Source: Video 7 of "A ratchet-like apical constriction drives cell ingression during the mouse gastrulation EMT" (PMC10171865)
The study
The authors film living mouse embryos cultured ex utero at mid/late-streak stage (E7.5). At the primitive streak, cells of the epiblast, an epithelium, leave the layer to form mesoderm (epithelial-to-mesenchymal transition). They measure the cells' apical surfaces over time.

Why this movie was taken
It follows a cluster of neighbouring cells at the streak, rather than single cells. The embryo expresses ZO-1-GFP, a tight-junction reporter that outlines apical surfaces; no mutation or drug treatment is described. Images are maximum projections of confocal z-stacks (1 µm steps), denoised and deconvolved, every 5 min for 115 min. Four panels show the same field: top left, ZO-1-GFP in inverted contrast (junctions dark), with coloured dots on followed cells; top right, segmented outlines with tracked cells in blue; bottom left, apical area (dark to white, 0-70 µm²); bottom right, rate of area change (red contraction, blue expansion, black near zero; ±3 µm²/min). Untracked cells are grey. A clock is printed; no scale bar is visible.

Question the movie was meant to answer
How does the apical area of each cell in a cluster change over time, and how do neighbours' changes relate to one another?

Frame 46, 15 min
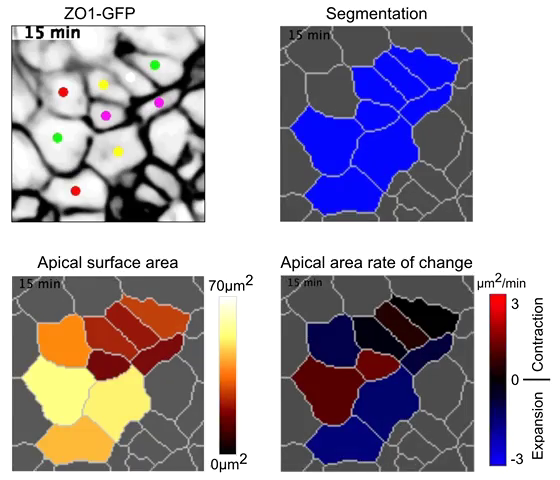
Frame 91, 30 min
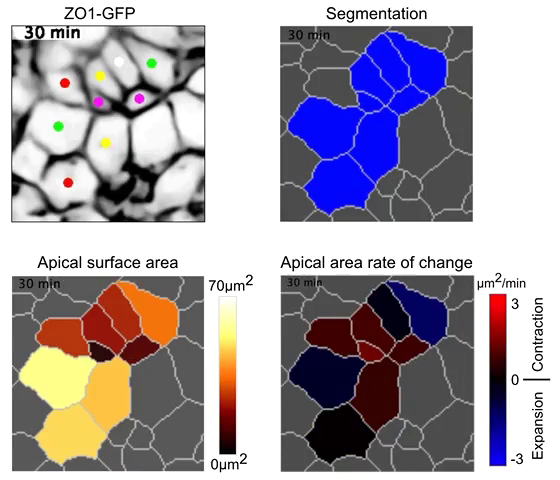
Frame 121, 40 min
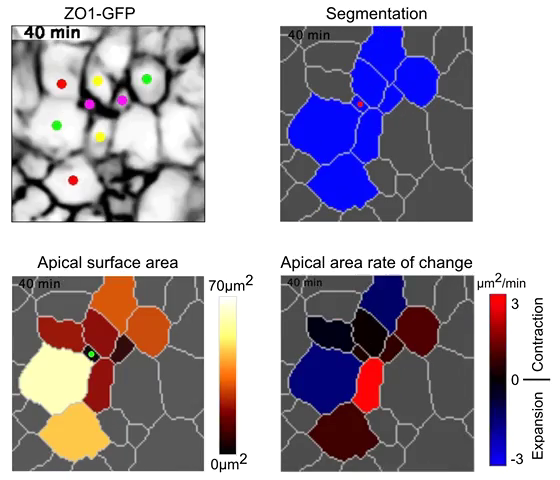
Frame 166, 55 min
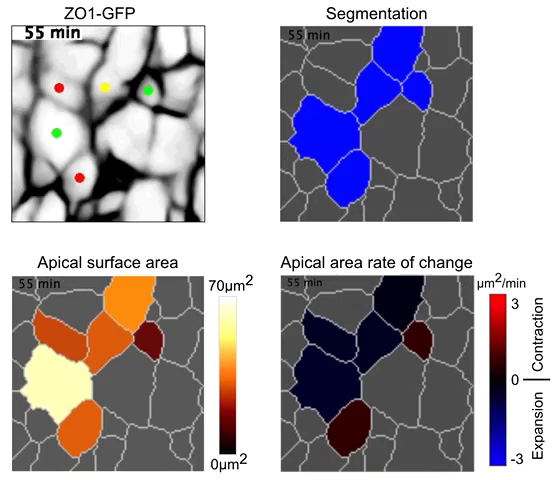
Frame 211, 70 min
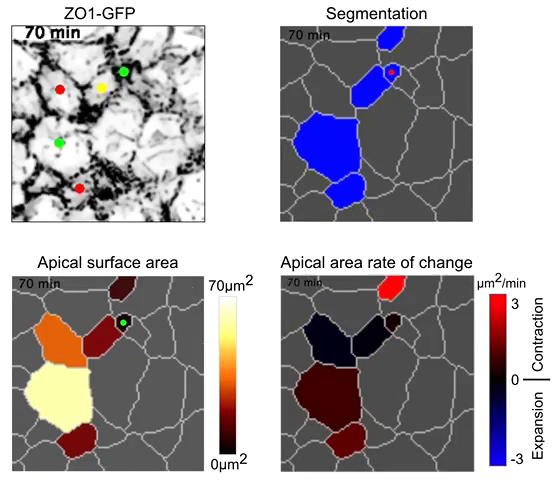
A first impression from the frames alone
Strong constriction may pass between touching cells as a delayed relay. The frames show that strong contraction usually occupies one followed cell at a time, and the leading cell often touches the previous one. The central cell leads at 15-30 min, then its lower neighbour at 35-45. The bottom cell makes its first large drop at 50, just as the lower apex reaches almost nothing. The largest cell starts at 90, as the bottom apex nears closure. The notes found no same-step correlation between neighbours, but that test would miss a hand-off delayed by 5-40 min. A relay could arise if an exit removes a load, remodels junctions or transfers tension to the next cell (guess). It would reconcile asynchronous exits with real coupling. The coordinated shrinkage of the top, upper-right, upper-middle and bottom cells at 65 min is an exception, and with nine cells chance adjacency is plausible.

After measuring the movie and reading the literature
Apparent constriction relay is no better than chance
Four touching cells in a mouse embryo do shrink strongly one after another, but among nine followed cells only 5 of 12 changes of the fastest-shrinking cell went to a cell that had touched the last one, where chance predicts about 6, so this cluster gives no good evidence of a hand-off.

What could not be tested comes first: no apex was ablated, tension was not measured, and the paper's full tracks were not available. This is a test of order and contact in nine cells, plus exits in one wider movie.

At the mouse primitive streak, epiblast cells shrink their apical surfaces and leave the sheet. The first reader saw strong shrinkage pass between touching cells, and proposed a delayed relay.

The listed sequence is real. I re-outlined all nine cells at 24 time points; outline rates match displayed colours (r=0.92). The central cell contracts at 15-30 min, the lower at 35-45, the bottom at 50 and the largest at 90-110, and each successive pair had touched. Two of these three hand-offs come as the previous apex nears closure (1.6 and 2.4 µm²), which favours the first reader. The raw ZO-1 panel shows the same shrinkage.

The general claim fails in this cluster. Only 5 of 12 changes of leader go to a cell that had touched the previous one; chance gives 6.1. Strong leaders give 3 of 8 against 3.7, or 2 of 4 against 1.8. Successive onsets touch in 3 of 8 steps against 4.4 in permutations. Correlations at delays of 0-40 min are not significantly higher for touching pairs. The chain omits strong contraction in four other cells, and four random cells form a touching chain 17% of the time. The lower cell contracts before the central cell has gone, so a completed exit did not start it.

The cluster is small: onset order would reveal only a nearly perfect relay. I therefore tested exits in Video 2. Here one result goes against my reading. Exits follow exits within 30 px in the previous 5-30 min 40 times of 110, against 25.4 when cells are matched by distance from the midline. Matched also along the streak, the excess is not significant (37 of 103 against 32.1; 46 against 45.7 at 40 px). Regional hot spots could explain this, but the strict match was not power-tested, so weak coupling remains open.

The paper already plots this cluster and says that some neighbours of the central cell ingress shortly after it and others later. It reports 52% of ingressing cells in pairs or small groups. In chick, ingressed cells promote further EMT through Nodal (PMC4029171), so the general idea is not new.

Seen: one four-cell chain, and no excess of touching hand-offs among nine cells. Inferred: largely independent constriction, with the chain selected by eye. Untested: any mechanism. I give weak local coupling about 12%.

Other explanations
1. Genuine delayed local coupling, mechanical or by signal (about 12%). For: in Video 2, exits follow an exit within 30 px in the preceding 5-30 min 40 times of 110 against 25.4 expected, matched only on distance from the midline (z 3.6; 40 px, z 2.4). Against: matching within 25 px across and 150 px along the streak gives 37 of 103 against 32.1 (z 1.4), and 46 against 45.7 at 40 px (z 0.1); the largest of those 12 windows is z 1.8 (30 px, 5-15 min). That match could remove some real coupling. The first linking gave only z 2.0-2.1 at best. P values are not corrected for the many windows.
2. Regional hot spots: cells at one streak position become competent together. Fits Video 2, where the excess falls once position is matched; not directly tested. Makes no prediction of order in this cluster.
3. Exit-triggered release of load. Against: central-to-lower overlap, and upper-left, also touching the largest cell, contracts at 80-85 just before it, so the bottom cell is not the only candidate cause. Tension was not measured.
4. Segmentation or projection artefact. Against for the chain: shrinkage is visible in the raw ZO-1 panel and colours agree with outlines. May explain the top cell at the edge and the extra coloured cell appearing at 90 min.

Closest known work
PMC10171865 (source; passages opened): same cells and same asynchrony, including some neighbours that follow shortly after; no test of delay against contact in the passages read.
PMC4029171 (Voiculescu et al. 2014, chick; passages opened), the nearest known result: ingressed cells raise the chance that epiblast cells undergo EMT through a Nodal-dependent community effect, called a chain reaction. Same idea that exits promote further exits; differs in species, in grafts assayed over hours, and in signal from ingressed mesoderm rather than apex-to-apex hand-off.
PMC7616279 (abstract opening only, not opened): crowding triggers delamination of mouse epiblast-like cells; a tissue-level cause without a relay.
PMC11308913 and PMC9499537 (abstract openings only, not opened): apoptosis-induced ERK waves in epithelia; different process.
What is left as new: no positive finding, only this contact-against-delay test, which is negative in nine cells and equivocal in Video 2.

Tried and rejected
Two earlier segmentations leaked between cells and were replaced. Leader sequence at four thresholds, onset order, and lagged correlation with permuted identities: none favour touching pairs. Same-step exit coupling in Video 2: 10 against 10.4 expected at 30 px, z -0.13. Delayed coupling in Video 2: first linking, z>1.96 in 2 of 18 windows; second linking, 6 of 12 with loose and 0 of 12 with strict matching. Positive control: relays simulated on the Video 2 cells held at their last positions are detected (loose matching, 40 px, 5-30 min) at z>1.96 in 92% of 60 runs for a two-fold hazard and 3% without relay. Missing: the strict match was not power-tested and calls ran out, so its null result does not count as evidence of absence. The lagged correlation in the nine cells had no positive control either. Video 2 limits: 117 tracks recovered of the 140 reported, some joined across gaps; distance is a proxy for contact.

